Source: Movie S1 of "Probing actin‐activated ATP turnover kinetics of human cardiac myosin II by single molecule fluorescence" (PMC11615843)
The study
The authors set up an assay in which expressed human cardiac myosin motor fragments are chemically linked to actin filaments held on a glass surface, and the turnover of fluorescent ATP is followed molecule by molecule. They tested three ways of holding the filaments on the surface.

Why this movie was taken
It belongs to the test of streptavidin-biotin attachment. Purified rabbit skeletal muscle actin filaments, labelled with Alexa 647 phalloidin (the fluorescence seen, in greyscale) and biotin phalloidin, were added to a flow cell whose nitrocellulose-coated glass carried streptavidin. This is before bovine serum albumin (BSA), a surface-blocking protein, was added. No cells. Single panel, epifluorescence, field 122 × 122 µm, recorded at 5 frames per second; stated playback is 10 times faster. No printed clock or scale bar.

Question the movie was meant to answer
How do the filaments behave on the streptavidin surface before BSA is added?

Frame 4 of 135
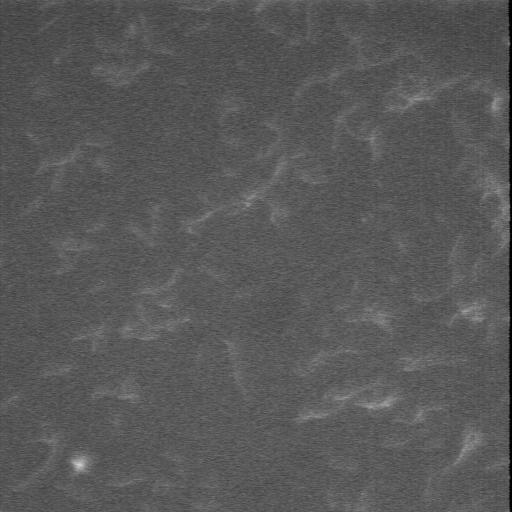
The system is purified: rabbit skeletal actin filaments near a nitrocellulose-coated glass surface carrying streptavidin, with no cells. Each filament is a two-stranded helix of actin subunits. Phalloidin binds between the subunits and stabilises the polymer, with the Alexa 647 form making it visible and the biotin form giving it handles for streptavidin. Phalloidin-actin bends thermally over a persistence length known to be roughly 18 µm, so a filament caught at few points should writhe, while one caught at many should lie still and sharp. Filaments must be firmly held if single ATP turnovers by linked cardiac myosin are to be followed, and this movie tests whether streptavidin holds them before BSA blocks the glass.

At this moment many filaments appear loosely held or free. Most are faint, smeared bands and patches rather than crisp lines, as expected if they fluctuate during an exposure of up to 0.2 s. One near the lower right corner narrows to a tail and fans out at the other end, suggesting a tether at one point and a swinging free length. A gently curved strand near the centre, almost 30 µm long, is better defined, so probably steadier. The compact bright spot may be an aggregate. Defocus could also blur filaments above the surface, so later frames must show whether they move.

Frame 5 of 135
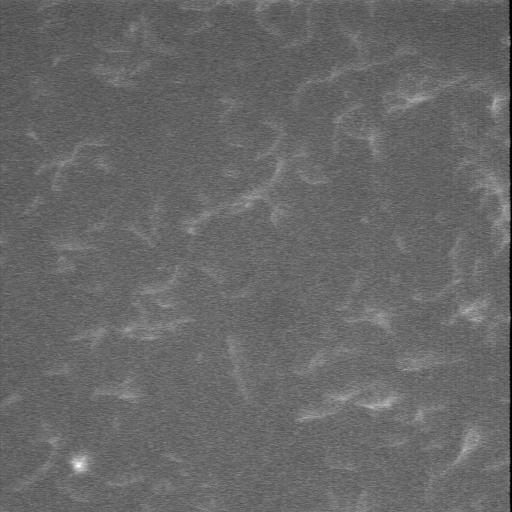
The filaments keep their places over this single step, and nothing yet shows clearly that parts of them are mobile. Below the centre, a faint filament about 17 µm long looks a little straighter at its upper end, and near the right edge the lower arm of a curved filament is better defined. Thermal bending of segments between or beyond attachment points could do this, but the change along the filaments is barely larger than the change in empty background, so it is not evidence on its own. The fan-ended filament keeps its narrow tail, and the long central strand and the compact spot stay put.

Staying in place does not yet prove tethering. If this step is one 0.2 s recording interval, even a free 10 µm filament would be expected to diffuse only a few tenths of a micrometre, and a slow flow of 1-2 µm/s would carry it no further, so neither can be excluded. The whole field brightens, background included, as the illumination comes on after dark opening frames; it does not indicate more actin binding.

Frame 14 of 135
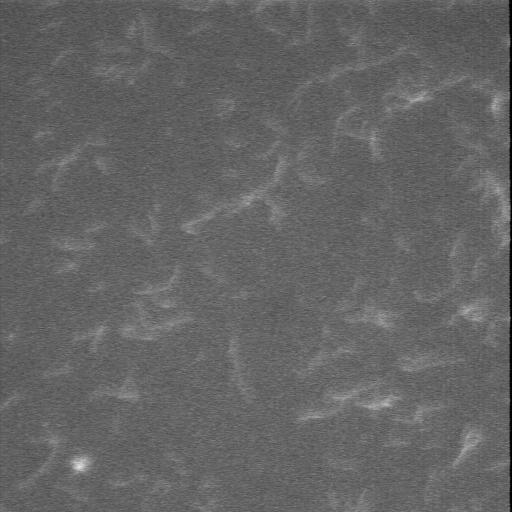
Most filaments behave as if tethered but slack: they keep their places while their free segments keep bending. The filament below the centre, nearly straight before, bows and partly straightens over the interval, while its upper end stays within about a micrometre.

A few short filaments are not held. One beneath the dense cluster near the top left slides about 3 µm to the right at roughly 1.5 µm/s, and another enters at the left edge and moves the same way. The shared direction suggests a weak flow carrying unattached filaments over the glass.

If the frames are consecutive, about 1.8 s has passed. A free 10 µm filament would be expected to diffuse roughly a micrometre and rotate by 10-20°, and flow would add a few micrometres. Yet most filaments, including many short ones, keep their position and orientation, so sparse streptavidin-biotin links probably hold them, though nonspecific sticking to unblocked glass could also contribute.

The broad end of the fan-ended filament has a stable hollow middle, so it is more likely a small loop or an end raised out of focus than a freely swinging length. The forks on the left and along the central strand persist; purified actin has no branching protein, so these are probably overlapping filaments.

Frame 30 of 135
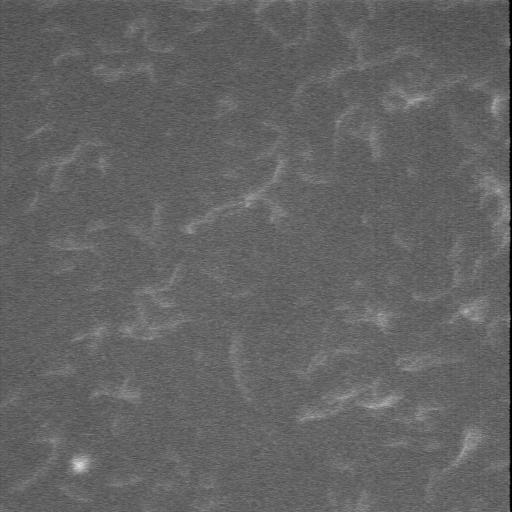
Most filaments remain anchored but slack, and thermal bending keeps reshaping their free lengths. Two short filaments at the left now form distinct lines, probably because they turn or move less during the exposure. One of them, isolated at the left, swings its axis while its centre stays put, as expected of a filament held at about one point. Below the centre, the filament's upper end broadens while its lower end stays narrow, so the upper part is probably freer for now.

Near the top left a strand seems to gain a bent end. This is probably not the strand's own arm: the short filament that was drifting along beneath the cluster fades as it reaches the strand and reappears on its far side, still travelling the same way at about 1.5 µm/s. The filament that entered at the left edge has faded from view after a few micrometres, probably by leaving the focal plane.

If frames are consecutive, 3.2 s have passed, in which a free 10 µm filament should diffuse roughly 2 µm, less near the glass. Most hold their places while unattached neighbours drift past, which strengthens the case for sparse anchoring.

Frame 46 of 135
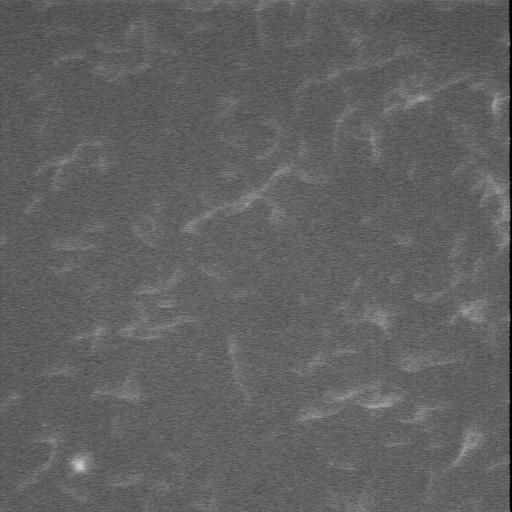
Most filaments stay sparsely tethered while thermal forces swing their unattached lengths. The central strand shows this best: its upper end curved away from the strand's axis, then swung outward by about 3 µm to lie nearly in line with it. Most of the swing took roughly a second if frames are consecutive, while the rest of the strand held. The last few micrometres are therefore free, so the earlier impression of a steady strand applies only to its body.

Below the centre, the filament's broad upper end has narrowed again, and just left of the central strand a V-shaped filament has rounded into a loop. Near the top edge, an arm that touched a neighbouring filament has swung away by about 5 µm and hangs free, so that contact was an overlap and not a branch.

The false 'bent end' on the strand near the top left has gone: the drifting short filament moved past it and faded, leaving the strand as it was. For the anchored majority, holding position for over 8 s favours attachment, but such loose ends would carry linked myosins about, making single-molecule ATP turnover hard to follow at a fixed spot.

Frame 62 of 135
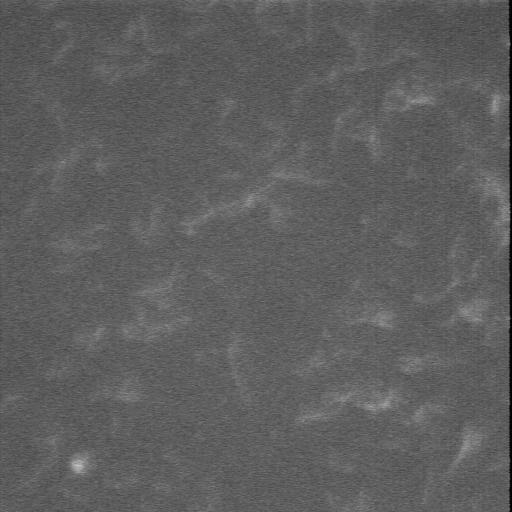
A short filament now comes off the glass. Isolated at the left, it had pivoted about one place for some 9 s; it blurs and dims for about a second, as if lifting from the focal plane, then reappears about 4 µm away and keeps moving to the right. The simplest reading is that its last attachment let go and the weak flow that moved other loose filaments took it. In the top-left corner a second short filament begins to creep the same way.

Most others keep their anchorages. The central strand's upper end swings further in the same direction as before, past the strand's axis, so that it now bends the other way and runs into the side arm that lay beyond its tip. That arm may be the strand's own free end or an overlapping filament. The arm near the top edge has swung back, and the loop beside the central strand has opened. Near the top left, a short filament has turned from almost level to steeply slanted in its own neighbourhood, probably pivoting about one attachment.

The general fading is shared by the compact spot, which also broadens slightly, so bleaching and slight defocus explain it better than mass release. Attachment before BSA outlasts 12 s for most filaments, but not for all.

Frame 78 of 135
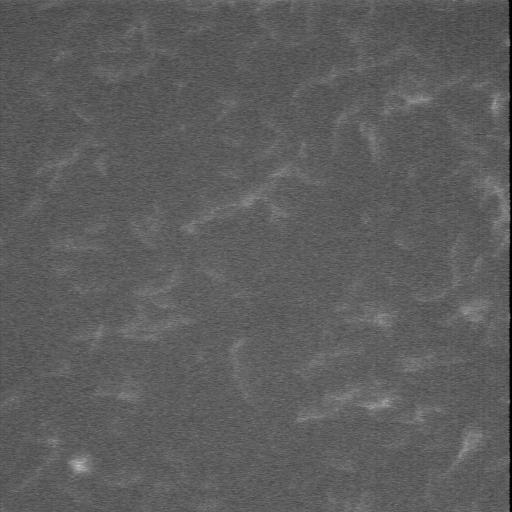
The surface now shows two populations. Most filaments stay put with slack lengths, while the released short filament travels on to the right by about 7 µm, averaging around 2 µm/s, and another short one passes the same way near the top. That pace and shared direction fit weak flow better than diffusion, which would be random and slower. At the left, a small bright spot appears beside a faint filament and stays there, probably a short filament or end-on piece arriving near the glass.

Among the held filaments, the central strand's bend has moved back toward its upper end, mainly in the last second if frames are consecutive. The arm beyond the bend shortened while its far end barely moved, leaving the total length near 37 µm. This makes one continuous filament, with slack between two holding points, somewhat more likely, although overlap is not excluded.

In the upper right, a short filament that met a level arm in a T now forms one slanted line, probably because the arm swung up. Below the centre, the filament's upper end hooks aside by 2-3 µm while its lower end holds, confirming that this end is the freer one. About 15 s of observation shows durable anchorage for most filaments, but no tightening onto the glass.

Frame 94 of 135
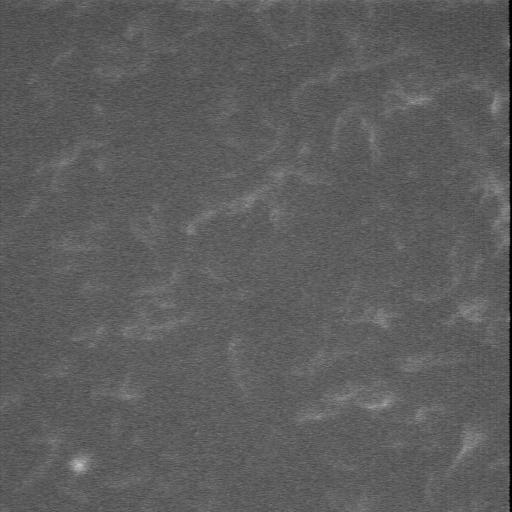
The held filaments keep fluctuating, and the central strand now shows that its body is slack too. Its lower stretch bows sideways by about half a micrometre and flattens again. The bowing is strongest about 5 and 11 µm from the lower end, while the lower end itself, a point about 9 µm along and the brighter point about 16 µm along hardly move. Actin pinned at those three places, with free spans of about 7-9 µm, would behave this way.

The released short filament nearly stops for about two seconds, turning in place, and then sets off again to the right. A brief new contact with the surface would explain the pause, but so would a chance step of diffusion against the flow. The bright spot that settled at the left also begins to move off, more slowly.

In the upper right, two arms now connect into a clear arch. One slack filament held along both legs would explain this, although two overlapping filaments would too. A turn of roughly 4 µm radius should cost about 7 kT of bending energy, so attachments probably help hold it. Below the centre, the hooked upper end has straightened again. Anchorage lasts for most filaments, but attachments remain too sparse to suppress bending.

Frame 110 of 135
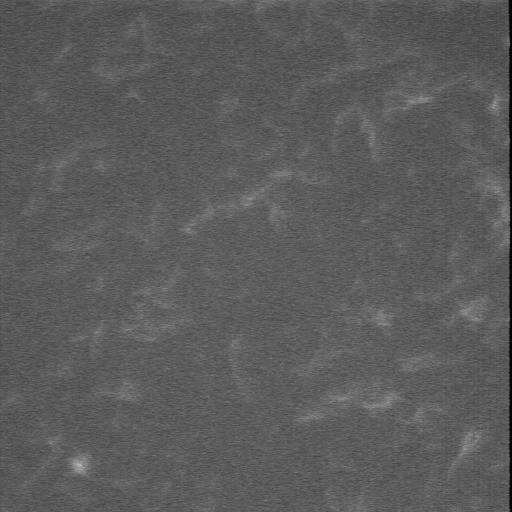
The held filaments still fluctuate about sparse anchorages, but the central strand now argues against one of my readings. Its upper end straightened to line up with a faint short patch already lying beyond it, then turned level again within the last 0.6 s if frames are consecutive. The side arm stayed visible a few micrometres away throughout, so it is more probably a separate overlapping filament than the strand's own end, weakening the single-filament view. The strand's lower body also straightened and bowed again between points that hardly moved.

The arch in the upper right largely persists, which fits legs held to the glass, although its left leg has dimmed.

The short filament released earlier is moving again. It can be followed almost frame by frame past the dense cluster near the top left, covering about 7 µm in 3 s, roughly 2 µm/s, while changing its tilt. A filament 4-6 µm long would typically diffuse about 2-3 µm in that time and in any direction, so weak flow probably carries it. Another short filament crosses near the top edge in the same direction at a similar pace, and the bright spot at the left keeps creeping that way. Longer neighbours do not shift, so flow does not overcome their attachments.

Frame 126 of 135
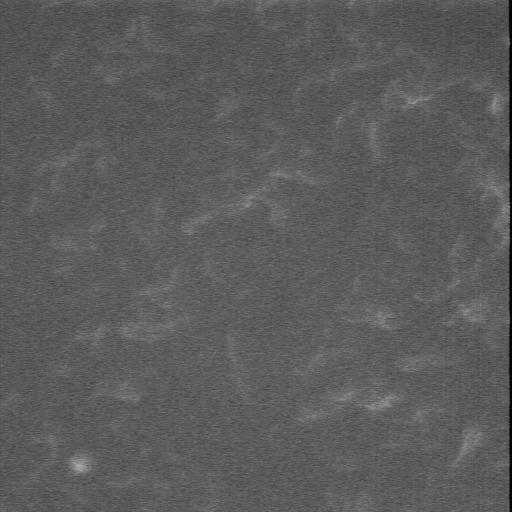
Near the end of the movie, about 25 s in if frames are consecutive, most filaments remain sparsely anchored and slack, while the released short filament continues to the right. It is now faint and some 25-30 µm from the place where it had been held, far beyond the 5-6 µm that diffusion alone would typically give over the 16 s since its release.

Among the held filaments the clearest swing is in the upper right, where a bright segment holds its place while its left arm leaves its downward slant and curls upward over about 2 s, carrying the tip several micrometres. The arm took a similar shape about 20 s ago and then returned, so this is a reversible swing of a free end about a held stretch.

The nearby arch loses its crown, partly regains it, then ends as two separate arms whose bases barely move. The crown may have lifted out of focus, but the left arm now points past the right one, so my single-filament reading is weaker and two filaments are at least as likely.

Below the centre, the curved filament straightens, and the central strand's body does too. Without progressive settling, streptavidin before BSA appears to retain most filaments without immobilising them, and to lose a few short ones.

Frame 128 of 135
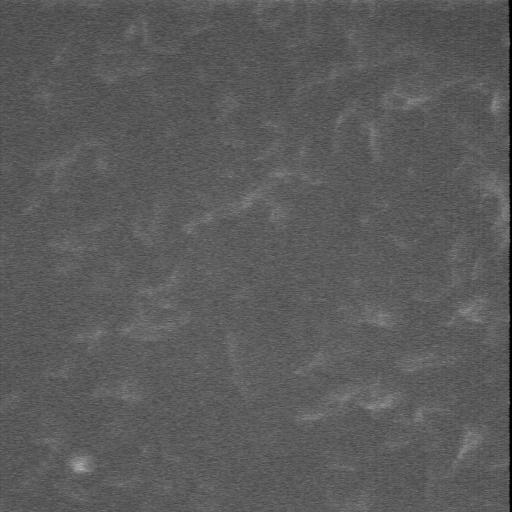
The filaments show no lasting change over these two frames, about 0.4 s if frames are consecutive. They stay in place while their slack lengths keep jittering thermally. Below the centre, the filament's lower half fades almost to background for one frame, then returns along nearly the same line while its upper part stays visible. That is too fast and too reversible for loss and regrowth of phalloidin-stabilised actin. The lower stretch probably lifted slightly out of focus or swung during the exposure, although the signal is close to the noise.

In the upper right, the swung arm remains curled upward and the held segment stays put, though dimmer. The central strand and its side arm also keep their places.

So short an interval adds little to the case for anchoring, since even a free 10 µm filament would be expected to move well under a micrometre. It does show that parts of a filament can change visibility within one or two exposures, so brief fading should not be read as detachment.

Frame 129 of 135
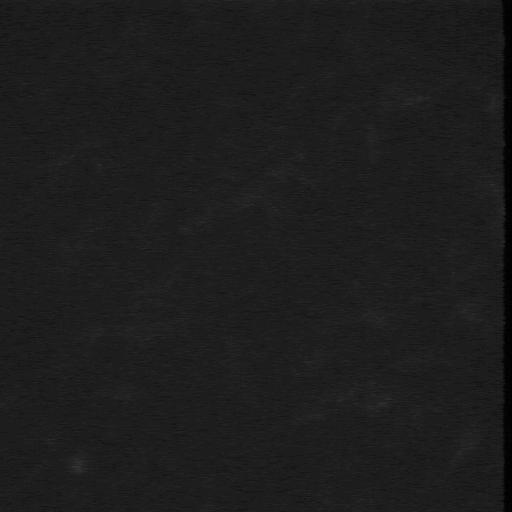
The filaments show no structural change over this step, about 0.2 s if frames are consecutive: the actin stays where it was while the fluorescence reporting it drops sharply. Background, filaments and compact spot dim together, so this probably reflects reduced excitation, such as a shutter or lamp change, or altered display scaling. Mass release or disassembly of phalloidin-stabilised actin would not darken the background so evenly, and bleaching had been gradual until now.

The central strand, the held segment in the upper right, the fan-ended filament and the compact spot can all still be made out at their previous positions. The filament below the centre is only just traceable, and several faint arms have sunk into noise, so their absence cannot be read as detachment or bending. This step neither strengthens nor weakens the case for sparse anchoring, since even free filaments would barely move in this time.

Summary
Phalloidin-stabilised actin filaments on the streptavidin surface fall into two groups. Most are held at a few points while thermal forces bend the lengths between and beyond them; a few short ones are loose or come loose and drift across the glass. Biotin-streptavidin links probably supply the holding points, although nonspecific sticking to unblocked glass could contribute. Times assume consecutive frames at 5 per second.

From the start, many filaments look smeared, as expected if they move during an exposure or lie slightly out of focus. By about 3 s (frame 30) most have kept their places while their arms change shape, and a short filament has drifted past the cluster near the top left. Between roughly 6 and 12 s the central strand's upper end swings across the strand's axis in one direction, then moves partly back and forth; its lower body bows, and the filament below the centre hooks and straightens. At about 9-10 s (frames 47-59) a short filament at the left, which had pivoted in place, lets go and travels 25-30 µm to the right by the end, at nearly 2 µm/s with a pause. Several other short filaments and one bright spot move the same way. Around 23 s, an arm in the upper right curls upward about a held segment, as it had done earlier. The sharp dimming at frame 129 affects the background too, so it reflects illumination or display, not actin loss. No progressive settling onto the glass is visible.

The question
Before BSA, most filaments stay at their sites for the 25 s of illumination but are not immobilised: their ends swing by several micrometres and their bodies bow by up to about one. About 78 of 100 filament patches found at the start still overlap actin signal at the end, and swinging arms and fading account for some of the rest. Frames 30, 78 and 110 show the bending best, in the central strand and the filament below the centre; frames 46, 62 and 126 show the released filament before, during and after its journey. Detachment therefore occurs before BSA, but is rare and seen only in short filaments.

The movie answers the descriptive question clearly for the longer filaments, and less well for short, faint ones, several of which fade in or out of focus. It does not show whether streptavidin does the holding, because there is no biotin-free control, nor what BSA changes. Frame 129 is too dim to add evidence, and the frames after it are black.

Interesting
The central strand bows most at about 5 and 11 µm from its lower end, and hardly moves at that end, about 9 µm along and about 16 µm along. Working attachments may thus be 7-9 µm apart, far sparser than the biotin sites are likely to be. I am fairly confident of the bowing, less that every still point is an attachment. Varying the biotin phalloidin fraction and mapping fluctuation along each filament would test it.

Loose filaments share one direction, at about 0.5-2 µm/s, so a weak residual flow probably carries them. Flow would pull on tethers as well, so a release may reflect both few bonds and a small steady force. The shared drift is well supported, its source a guess. Sealing the chamber or tracking inert beads would separate flow from diffusion.

Slack lengths do not progressively zip onto the surface over 25 s, and the released filament pauses for about 2 s but does not stay. Perhaps biotin is poorly reachable, active streptavidin is scarce, or negatively charged actin is repelled by the surface. The lack of settling is moderately certain, its cause a guess. Labelled biotin could count active sites, and changing salt would test repulsion.

